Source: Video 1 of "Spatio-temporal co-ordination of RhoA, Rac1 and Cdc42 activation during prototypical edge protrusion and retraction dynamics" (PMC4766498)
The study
The authors plate REF52 rat embryonic fibroblasts in fibronectin-coated microfluidic chips, apply and wash out pulses of platelet-derived growth factor (PDGF) or the Rho kinase inhibitor Y-27632, and follow the cell edge, F-actin, adhesions and RhoA, Rac1 and Cdc42 activity biosensors.

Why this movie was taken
It is part of the basic description of the response to a PDGF pulse. One serum-starved cell expressing Lifeact-mCherry (marks F-actin) is imaged by epifluorescence. Upper left: cell outline, colour-coded by local edge velocity (colour key not shown). Upper right: F-actin colour-coded by fluorescence intensity; a box marks the inset. Lower: magnified inset in inverted contrast (darker = more F-actin). A red bar marks when PDGF (40 ng/ml) is present. The text gives a 30 min pulse and 2 min between images; the printed clock (hours:minutes) runs from 00:00 to 02:12. Scale bars 10 µm.

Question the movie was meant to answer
How do the cell edge and the F-actin network behave before, during and after a PDGF pulse?

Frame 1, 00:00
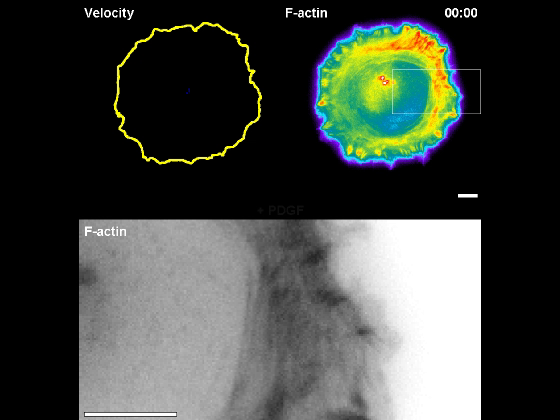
This REF52 fibroblast is spread on fibronectin and resting without growth factor, its shape set by a balance between actin polymerisation pushing the membrane out and myosin II pulling on actin bundles anchored at integrin adhesions. In fibroblasts generally, Rac1 promotes Arp2/3-driven branched actin and lamellipodia, while RhoA, through Rho kinase and formins, promotes contractile bundles and adhesion maturation. PDGF receptors activate PI3K and Rac1 in particular, so the pulse asks how an edge under tension switches to protrusion, and whether it returns once the ligand is washed out.

The cell looks contractile and unpolarised. Lifeact shows a thick ring of circumferential bundles around a dimmer interior, with short radial bundles ending in F-actin-rich foci at the margin, probably where adhesions anchor them. The edge bows inward between small points, as expected if tension pulls on membrane held at discrete anchors. No broad lamellipodium is evident; the inset shows only faint F-actin beyond the foci. The ring is denser along one flank, so the actin is uneven although the outline is nearly round. The bright central spots are unidentified; epifluorescence also sums cell thickness, so central signal is not purely F-actin density. One frame cannot establish edge motion, so the uniform velocity outline is uninformative here.

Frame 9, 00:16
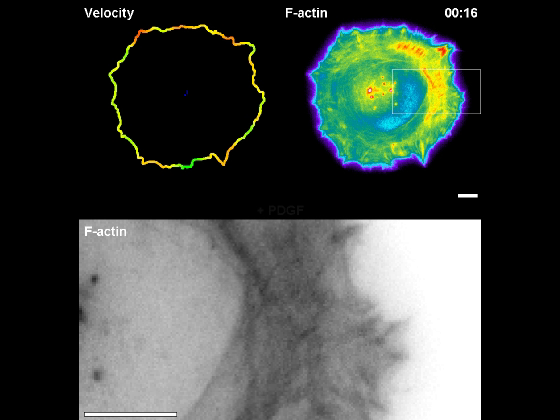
The unstimulated fibroblast is not static: with no PDGF mark yet, its edge is remodelling while the cell stays nearly round and gains about 5% in area. Velocity differs in short patches around the perimeter, but the displacements are not evenly spread. The actin-dense upper flank draws in by nearly 3 µm at one corner, while the lower and upper-left margins gain about 2 µm, so a slight bias may already be forming. Without a key, the outline colours alone do not give direction.

In the inset, the dense foci beside the bowed-in edge disperse over the first 8 min or so, while another actin-rich spike appears above. A thin, F-actin-poor sheet then partly fills the bay, advancing 1–2 µm. Local loss of anchorage or tension probably lets polymerisation push membrane forward there, though no adhesion or RhoA signal is shown.

The peripheral bundles also loosen and many marginal foci fade, while an oblique bundle condenses at the ring's inner border. Bleaching could contribute to the dimming but not to this rearrangement. The changing central puncta could be actin-coated vesicles, but remain unidentified. PDGF's effect must be judged against this fluctuating baseline.

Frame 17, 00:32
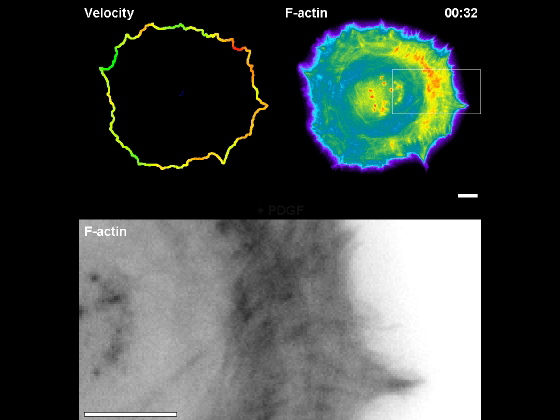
Still with no PDGF mark, the fibroblast develops a weak spontaneous polarity. The actin-dense flank draws in by up to about 3–4 µm at its upper corner, while the opposite, actin-poorer margin extends about 5 µm at its most prominent point. A fixed spike elsewhere argues against stage drift. These displacements show that the warmer outline codes mark retraction and the greener ones protrusion, and the bias persists through most of this interval.

In the inset, several marginal spikes resolve into one. A thin process extends and thickens as its neighbours withdraw, leaving a fine strand like a retraction fibre and an inward-curving edge. Probably weaker anchors released under myosin tension while one held.

Inside, the oblique bundle breaks up and the actin-poor crescent fills in. Actin patches appear there within minutes, cluster, then disperse into an arc of puncta, so they are short-lived assemblies, possibly on membranes.

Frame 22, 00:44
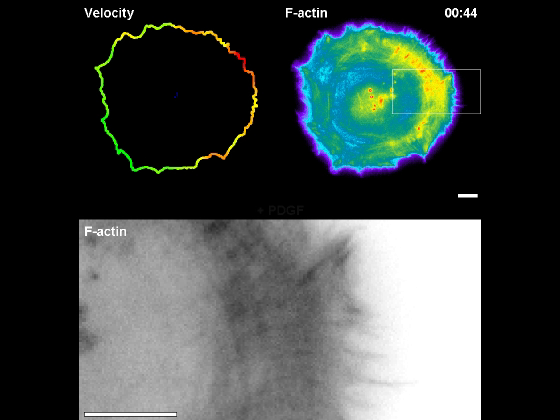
Still without a PDGF mark, the fibroblast consolidates its spontaneous polarity into slow net displacement: the actin-dense flank acts as a rear while the actin-poor margin opposite advances roughly 3–4 µm. The last firm anchor on that rear then yields. Its spike narrows by 00:36 and collapses by 00:40, and the outline there moves in about 5–6 µm. The strand's tip barely moves, so this is a retraction fibre left on the substrate, and several more appear beside it. The warmest velocity mark falls on the spike as it collapses, strengthening the retraction reading.

Probably actomyosin tension overcame the weakening adhesion, smoothing the edge. Load may have shifted to the neighbouring corner, where an oblique actin bundle thickens from 00:40, although force is not measured.

The dense ring persists but becomes more even. The central arc of puncta condenses into one patch by 00:38 and is gone by 00:40, confirming turnover within minutes. Directional movement therefore cannot by itself be taken as a PDGF response.

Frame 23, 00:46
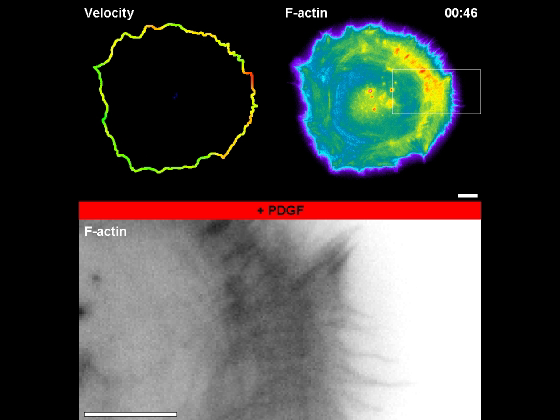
PDGF is now marked as present, but the fibroblast has not visibly switched programme: its rear is still retracting as it did before stimulation. Inside the inset, the margin below the corner draws in by roughly 1 µm and uncovers more of the fine strands, while the longest strand's tip stays put, as expected of retraction fibres still stuck to fibronectin. The strongest retraction mark moves from the flank above to this corner, where the oblique bundles remain dense and look more sharply separated. That fits tension still pulling on the surviving anchor.

The rest of the outline barely changes, and no broad lamellipodium or loss of the actin ring is evident. The ring's inner border looks somewhat patchier, within its earlier fluctuation. In other cells, PDGF receptors can activate PI3K within a minute or so, so signalling may already have begun. The ligand has been marked for at most one 2 min interval, so this frame serves best as the starting point for judging the response.

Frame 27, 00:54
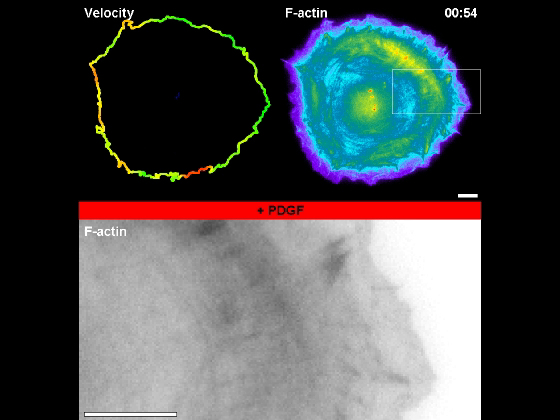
The fibroblast has switched from retraction to protrusion around nearly its whole margin, so the spontaneous polarity is overridden. Cell area rises by about 15%, with the largest advances, roughly 4–7 µm, along the lower margin and the former rear, and smaller ones near the top. In the inset, thin membrane webs fill between the retraction fibres by 00:48. A continuous F-actin-poor sheet joins them by 00:50. By 00:54 its edge, slightly past the longest fibre's tip, lies nearly 10 µm beyond the old dense cell border but about 6 µm beyond the faint rim, and beside the corner it gains only 2–3 µm. Fibres still attached to fibronectin probably served as tracks and anchors. Known PI3K–Rac1–Arp2/3 signalling could drive this; Rac1 is not measured here, although a Rac1 reporter in a companion cell rises at the periphery within a few minutes of PDGF.

Meanwhile, the dense ring weakens by about a sixth, too abruptly for bleaching alone, while total Lifeact signal falls only about 1%. The signal is therefore mostly spread over a larger, thinner cell, with local bundle disassembly. The corner bundle loses its inner part, leaving an isolated focus, perhaps at an old adhesion, and the central puncta dwindle. Warm velocity marks along the lower margin contradict its widening rim, probably because the outline misses dim lamellipodium.

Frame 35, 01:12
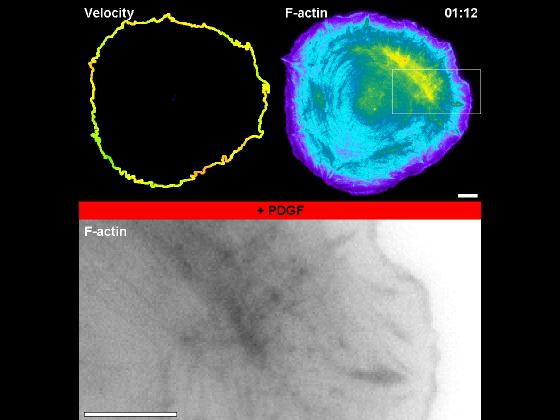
The fibroblast's spreading slows and becomes uneven while PDGF remains, and its interior actin is rebuilt. Area grows another 11%, most of it before about 01:02. The lower margins advance 3–5 µm and the left about 2–3 µm, but the upper flank gains roughly 2 µm, then pauses and pulls back in places. In the inset the pointed front rounds out by 01:00, then its tip stalls while the edge above draws in roughly 1–2 µm. Polymerisation is probably now nearly balanced by retrograde flow, membrane tension or renewed contraction.

Inside this front, the isolated focus extends into paired radial bundles by 01:00 and largely fades by 01:10, while another behind the tip thickens. Anchorage may be shifting to newer adhesions, though none is labelled.

The old dense arc dims until about 01:02 and the last central puncta are almost gone by about 00:56. Haze then brightens near the arc by 01:06. By 01:10 F-actin has gathered into bright foci with radiating fibres, which by 01:12 join into an oblique band, as the lower interior dims further. Total Lifeact signal stays nearly constant, so this local gain argues for reorganisation rather than simple disassembly; actomyosin clustering is plausible, and dorsal ruffling is an alternative.

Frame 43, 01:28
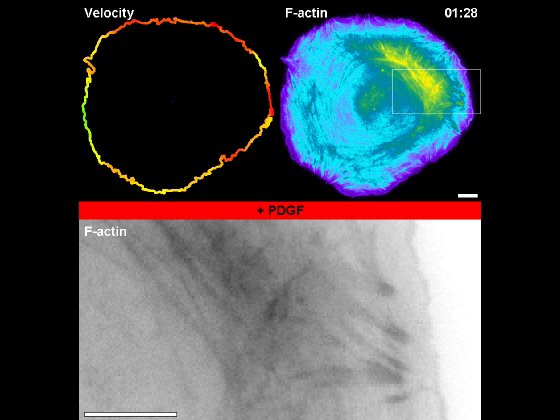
The fibroblast shifts from rapid spreading to consolidation under PDGF, rebuilding ordered, anchored F-actin behind a still-extended edge. In the inset, the notch above the stalled tip fills by about 01:18. That shoulder then advances further, about 4 µm overall, while the tip hardly moves. The front becomes broad and smooth rather than pointed.

Behind it, several faint foci beside the large one strengthen from about 01:16. By 01:28 they form a dense row a few µm from the edge, with radial bundles running inward. Lifeact marks no adhesions, but adhesions maturing under renewed pull would explain this; in a companion cell carrying VASP, adhesions near the edge also enlarge before washout. The oblique band resolves into long, curved bundles bordering a dimmer centre, resembling contractile transverse arcs, which supports reorganisation over dorsal ruffling alone.

Elsewhere the dim rim narrows as radial bundles reach closer to the margin. The left margin creeps outward until part of it leaves the field at about 01:22, so it cannot be followed further. Cell area peaks at about 01:24–01:28, some 30% above its value at PDGF onset. The upper and upper-left margins have already pulled back 1–2 µm in places, leaving short fibres, and by 01:28 retraction marks cover about half of the outline. Because PDGF remains marked 42 min after its first appearance, this rebuilding precedes washout, probably through adaptation or mechanical feedback.

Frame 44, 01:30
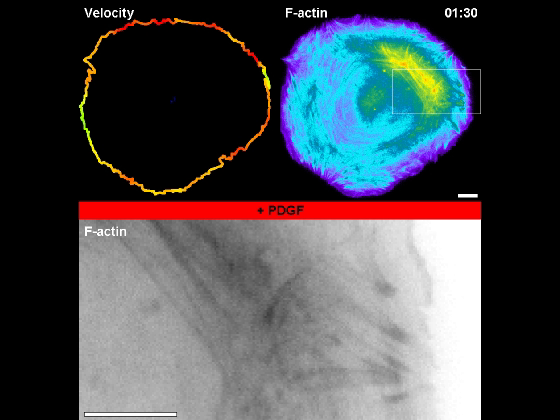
The fibroblast begins to give up the thin sheet ahead of its rebuilt anchors, although PDGF is still marked as present. Retraction marks now cover about two thirds of the outline, the most so far, but each stretch moves by less than 1 µm, and area falls only about 1.4%. In the inset, the continuous front breaks up below the shoulder: the faint sheet there loses its sharp rim and draws back by roughly 1 µm, leaving a small step beside the neighbouring edge, which holds. The row of F-actin foci behind it hardly moves, so the loss is confined to the unanchored lamellipodium. Polymerisation there has probably fallen slightly below retrograde flow. Whole-cell Lifeact signal also drops about 3% in this one interval, so a slight focus or medium change could exaggerate the loss of a dim rim.

Deeper in, the oblique band brightens at several spots, and its inner long bundles look straighter and more distinct, while the opposite interior dims a little further. This fits continued actomyosin bundling and rising tension, though force is not measured. RhoA need not be recovering only now: in a companion cell with a RhoA reporter, the ratio near the edge climbs throughout the pulse. This is therefore a shallow, widespread withdrawal, too small to call whole-cell retraction, and it comes before the marked washout.

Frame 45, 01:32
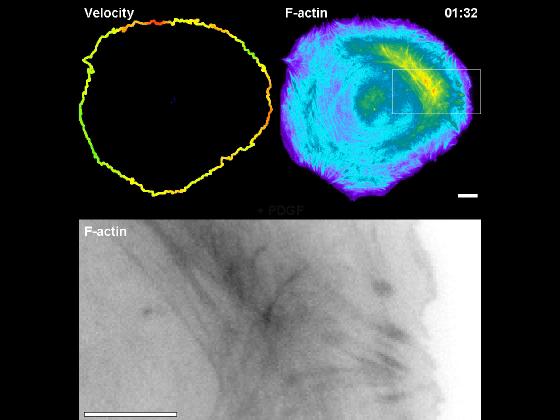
PDGF is no longer marked as present, but the fibroblast does not collapse: it stays spread, and its edge shows no immediate washout response. Retraction marks fall from about two thirds to a tenth of the outline, and cell area is unchanged within error. In the inset, the faint sheet below the shoulder regains a clearer rim and lies up to about 0.7 µm further out, with only a small notch left. The small area lost just before is not regained, however, so the withdrawal has paused rather than reversed. Sharper foci and interior puncta suggest that focus also changed slightly.

The anchored foci barely move. Deeper in, F-actin bundles converge more tightly on one dense node, giving it a star-like form, while the upper part of the oblique band dims. Local actomyosin contraction could gather them, though sharper focus may exaggerate this. Ligand has been unmarked for at most one interval, and internalised receptors can keep signalling in other cells, so this frame is the baseline for washout.

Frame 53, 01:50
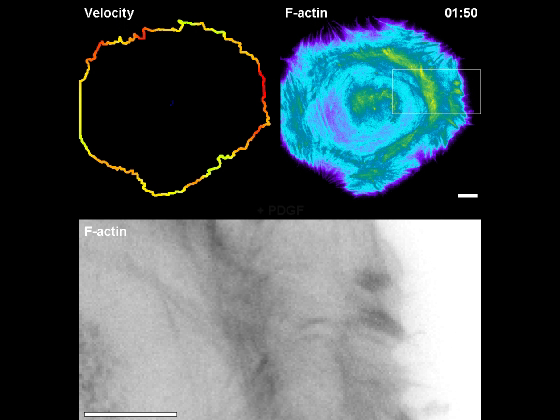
With PDGF gone, the fibroblast returns from consolidation to contraction, drawing its margin back toward the anchored F-actin over about 15 min. In the inset, the thin sheet recedes slowly at first, then faster after about 01:44. It loses roughly 3 µm in all and leaves fine strands, probably retraction fibres. The upper-left margin withdraws furthest, by about 4–5 µm, exposing long parallel fibres, and the lower-left draws in about 2–3 µm. This makes the outline angular, as when tension bows membrane between surviving anchors, so the withdrawal is not led by the former rear. Total area still falls by only about 4%.

The row of foci resolves into two larger, denser ones that shift inward only about 1 µm, so the edge now nearly meets them. The lower foci fade early, perhaps transferring load. The star-like node disperses by about 01:40, while the oblique band narrows and dims. F-actin gains along the lower interior link it into a ring resembling the resting state.

Falling Rac1-driven polymerisation against persistent myosin tension could explain this, though neither is measured here. A further rise in RhoA is not required: in a companion cell, the RhoA reporter is highest near the end of the pulse and falls as that cell contracts. Consolidation began before washout, so ligand removal is not the sole cause. The far left margin is cut off by the field, so its flat outline is uninformative.

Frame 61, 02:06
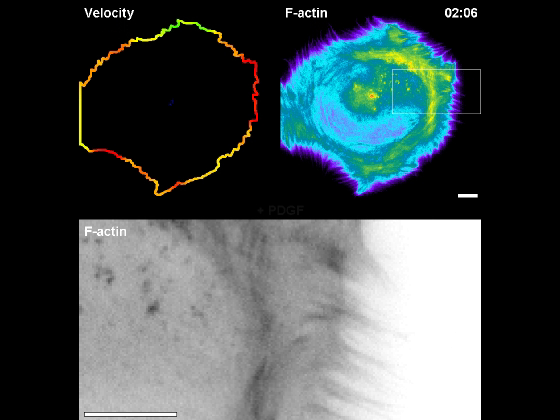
The fibroblast's contraction deepens after washout as marginal anchors yield one after another. In the inset, the lower large focus disappears by 01:56, while the upper one persists and slides about 4 µm inward, mostly after 02:00. The main edge retracts roughly 6 µm, exposing parallel retraction fibres still fixed at their outer ends. The upper-left and lower-left margins also draw in, the latter bowing between retained points, while the top barely moves. Probably myosin tension exceeds weakening adhesions, and fragments of membrane stay stuck to fibronectin.

Inside, a front of F-actin puncta travels outward from the centre from 01:50, reaching the curved band by 01:58–02:00, then thins to scattered, bright puncta. It covers about 15 µm at roughly 1.5 µm/min, so successive assembly and disassembly is likelier than one rigid structure moving. An excitable actin wave, perhaps involving membranes or Cdc42, is a guess. The band intensifies in its wake and narrows into a smooth arc, restoring the asymmetric ring. The pre-stimulus puncta, which I called clustering and dispersing, may have been a similar wave, so PDGF need not be its trigger.

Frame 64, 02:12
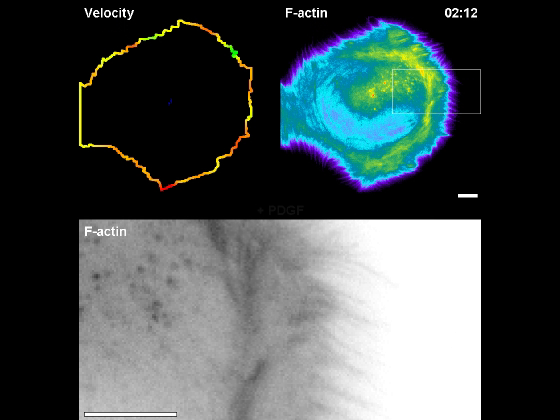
The fibroblast loses its last large anchored F-actin focus at the former rear, and the corner it held collapses inward. In the inset, this upper focus stays dense at 02:08 but has already slid about 2 µm. By 02:10 it has shrunk and faded, leaving a faint remnant roughly 4–5 µm inward by 02:12. The adjoining edge draws back with it, leaving long retraction fibres fixed at their outer ends. Sliding before fading suggests an adhesion slipping under myosin pull, then disassembling as its load is released, though adhesions are unlabelled. Smaller radial bundles below survive, and the retraction marks there weaken by 02:12, so contraction is locally slowing. The lower point still pulls in by 2–3 µm.

The curved band shifts inward about 2 µm, consistent with shortening as its outer anchors yield. Between it and the centre, F-actin puncta multiply from 02:08 and merge into an elongated patch, probably another round of assembly. About 40 min after washout, the contractile ring is back, but the cell has not reached a steady state.

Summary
The fibroblast's edge reflects a contest between actin polymerisation pushing membrane outward and actomyosin tension pulling on anchored bundles. Before PDGF (00:00–00:44), the edge fluctuated, then a weak polarity emerged. The actin-dense flank became a retracting rear, leaving retraction fibres, while the opposite margin advanced. From about 00:48, soon after PDGF appeared, nearly the whole margin extended a thin, F-actin-poor sheet. Area rose about 15% by 00:54 and about 30% at its peak (01:24–01:28), with early advances of 4–7 µm at the lower margin and former rear. The peripheral ring weakened while total Lifeact signal hardly changed, so F-actin was largely redistributed. Spreading slowed after about 01:02, and from about 01:06–01:10 F-actin gathered into an oblique band, with a row of anchored foci behind the edge by 01:28. After washout (by 01:32) the cell lost little area for about 10 min. Retraction then accelerated and was fastest after 02:00, as foci slid inward and faded, exposing new fibres. By 02:12 an arc-like ring had re-formed. Rac1–Arp2/3 activity during spreading and RhoA–myosin tension are plausible drivers, unmeasured here.

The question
The movie answers this clearly for one cell's behaviour, and only partly for PDGF as the cause. Before the pulse, dense peripheral F-actin accompanies local fluctuation and slow rear retraction (00:00, 00:44). During it, the margin spreads broadly and the ring weakens (00:54), then actin is rebuilt behind a nearly stable edge (01:12, 01:28), although the upper margins already begin to pull back. After it, the edge pauses, then withdraws, and the ring returns (01:32, 01:50, 02:12). The recovery is incomplete: the final cell is angular, still contracting and larger than at the start. There is no mock exchange or second cell in this movie, and part of the left margin leaves the field from about 01:22, so late areas are underestimates. Companion cells with VASP or RhoA reporters also spread within minutes of PDGF and, in the RhoA cell, contract several minutes after washout, which supports PDGF as the trigger. PDGF is marked for about 44 clock minutes, not 30, so rates are provisional.

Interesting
1. The former rear re-spread through its own retraction fibres, and the dense F-actin band stayed on that flank, yet the edge kept little memory of the polarity. During the pulse the lower margin advanced as far, and after washout the upper-left margin, which had led before PDGF, retracted about as far as the former rear, roughly 9 µm each. The observation is firm, the meaning tentative: edge motion after washout may depend on which local anchors fail rather than on where the old band lies. Test: sever fibres by laser, or block myosin during the pulse, and map where each margin yields.

2. F-actin reorganised and spreading slowed before washout, suggesting receptor adaptation or mechanical feedback. In companion cells, a Rac1 reporter peaks and then falls while PDGF is still marked, and a RhoA reporter at the edge rises through the pulse and falls afterwards. RhoA is also active near protruding edges in other fibroblasts (PMC3818223), so a simple switch from Rac1 to RhoA is too simple. I am fairly confident of the timing, not the cause. Test: vary pulse length while imaging PI3K, Rac1 and RhoA reporters with paxillin, with and without Y-27632.

3. F-actin puncta spread outward at about 1.5 µm/min between 01:50 and 02:00, and the band intensified behind them; more puncta formed after 02:08. This could be an excitable actin wave or actin on vesicles. Moderate confidence in the travelling front, low in the mechanism. Test: fast TIRF and confocal imaging with membrane, clathrin and Arp2/3 markers, plus Cdc42 or Arp2/3 inhibition.

